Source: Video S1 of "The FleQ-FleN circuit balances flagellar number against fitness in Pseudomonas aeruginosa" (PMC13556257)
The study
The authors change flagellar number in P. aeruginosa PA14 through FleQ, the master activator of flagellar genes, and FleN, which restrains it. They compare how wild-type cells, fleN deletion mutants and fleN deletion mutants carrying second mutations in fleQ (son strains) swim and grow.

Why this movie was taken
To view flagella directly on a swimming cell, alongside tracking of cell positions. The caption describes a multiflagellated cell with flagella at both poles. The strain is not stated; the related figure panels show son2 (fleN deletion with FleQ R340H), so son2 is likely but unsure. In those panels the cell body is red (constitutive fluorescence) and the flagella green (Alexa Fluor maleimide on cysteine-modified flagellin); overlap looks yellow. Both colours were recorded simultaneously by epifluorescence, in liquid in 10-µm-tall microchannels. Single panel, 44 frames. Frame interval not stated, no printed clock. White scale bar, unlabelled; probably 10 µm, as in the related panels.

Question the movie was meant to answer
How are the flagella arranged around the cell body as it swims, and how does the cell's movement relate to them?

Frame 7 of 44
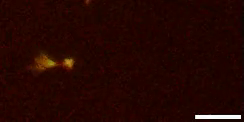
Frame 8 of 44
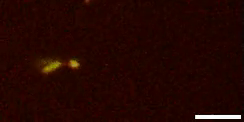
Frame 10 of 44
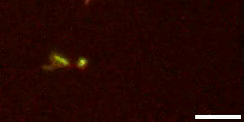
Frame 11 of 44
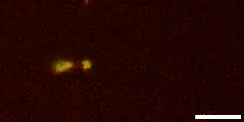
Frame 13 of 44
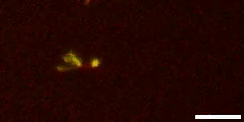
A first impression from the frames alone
Two kinds of stop: heading is kept when the front tuft is compact and lost when it is open. Seen: through the near-pause (5-6) and long halt (14-19) the front tuft stays compact and the cell resumes almost the same line. Sideways deviation up to frame 32 is under about 1 µm over roughly 20 µm. In the stall at 33-36 the front flagella open, and the next path (38-42) is turned by roughly 55-60°. The stop at 43-44, also with an open front, again comes with a pivot. Inference: in a bipolar cell the front tuft's state, more than stopping itself, may set whether a pause reorients the cell. The second pole could then act as a steering organ, with consequences for chemotaxis and fitness of multiflagellated strains.

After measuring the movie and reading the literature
Cell turns when a leading-end flagellum springs open
In one bacterium with flagella at both ends, two stops were followed by straight swimming and a third, in which a leading-end flagellum opened out, by a turn of about 50 degrees; the authors' own video legend already reports that turn, and the rear flagella changed direction in the same frame, so the front cannot be singled out as the cause.

The decisive tests, many cells scored at each stop and one pole's flagella removed, cannot be run on these files. What follows is three scorable stops of one cell.

The movie shows a P. aeruginosa cell lacking FleN, with a flagellar tuft at each pole, swimming with its left-hand tuft behind it. The first reader proposed that a stop keeps the heading when the front tuft is compact and loses it when that tuft opens.

The contrast is in the pixels: 2 of 2 compact-front stops kept heading, and 1 of 1 open-front stops turned. Over frames 1-32 the cell advanced 22.1 µm with a sideways spread of 0.28 µm SD, despite a near-pause at 5-6 and a halt at 14-19; headings agree within about 4 degrees across them. After the stall at 33-36, heading went from -4±2 to about 47-50 degrees, a turn of 51-54 rather than 55-60. Front reach rose at that stall at every threshold tried, although it measured shorter again during the new run as the flagellum dimmed. The claimed pivot at 43-44 fails: the cell still moves half a micrometre per frame and the file ends.

What the reader left out is the rear tuft. At frame 33 its brightest bundle swung to a direction that would push the cell toward +65 degrees, and it stayed at 55-65 through the new run, near the new heading. Two results weigh against the rear as sole cause: it splayed as widely at the straight stops, and its direction did not predict heading in frames 1-31 (Spearman 0.15, n=19). But front opening and a lasting rear tilt occur together in the only turn, so they cannot be separated. The best reading, an inference, is that both disordered poles turned the cell together.

Video S2 gives no test. Its moving cell has no resolvable front tuft, yet turns while its flagella are splayed.

The source has already made the central point: the legend of Video S1 says one right-pole flagellum unbundles at the end, 'changing the cell's trajectory', and the Results say cells swim best with one pole active, or with the other wrapped. Supplementary Figures S1 and S3 do not show turning; the Fig. 4 image could not be opened. In Helicobacter suis, cells with both tufts extended reorient more; in P. putida, short pauses barely change course. What remains is a stop-by-stop contrast from one cell, confounded by the rear tuft. Interest is low.

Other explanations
1) Front opening alone steers (first reader; the legend's wording). For: at both straight stops the rear tuft splayed as widely, with its bundle about 30 deg (5-6) and 50 deg (14-17) off axis, yet no turn followed; rear direction did not predict heading in frames 1-31. Against: the rear tuft re-formed before leaving the early halt (21-22) but stayed off axis after 33, so the two are confounded in the only turn. About 0.2.
2) Rear bundle direction alone sets the heading; the front opens incidentally. For: 55-65 deg against heading 47-50; in Video S2 a cell with no resolvable second-pole tuft turns while splayed. Against: the null result in frames 1-31. About 0.12.
3) Chance, wall or hydrodynamic interaction, or motion in depth in a 10 µm channel. Against: the turn begins with the flagellar change. For: one event, no depth information, front dims during the run. About 0.07.
4) Image artefact (drift, spliced frames). Against: no sustained drift, no repeated frames. Under 0.01.

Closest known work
PMC13556257 (source, opened): nearest; same movie, same claim that front unbundling changes the trajectory. Left as new: the two straight stops with the front compact, the angles, and the simultaneous rear flip, all in one cell.
PMC6158295 (opened): Helicobacter suis, bipolar tufts; one extended and one wrapped gives ballistic tracks, both extended or both wrapped gives slower swimming with more reorientations. Same principle; scored by mode rather than per stop.
PMC7332011 (opened): Campylobacter jejuni wraps the leading flagellum; unwrapping accompanies reversal. Here the cell turns about 50 deg and does not reverse.
PMC5711944 (opened): P. putida, one polar tuft; short motor pauses barely affect course, longer ones halt the cell and the bundle disassembles; wrapping transitions have turn angles near 0 or 180.
PMC9021275 (abstract seen only): model of reorientation with a single polar tuft.

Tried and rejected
Body axis from red-channel principal axes was too noisy from frame 36 on. Front/rear splitting misassigned frames 30 and 41; headings use the red-neck position, checked by overlay, and front opening was remeasured independently at three thresholds. The second pivot at 43-44 was rejected as too short. Rear bundle direction as a step-by-step predictor of heading failed in frames 1-31 and is untestable in the new run (n=5). Video S2 was tried as a control: its flagella are too dense to tell one pole from two. Further searches found no closer case.

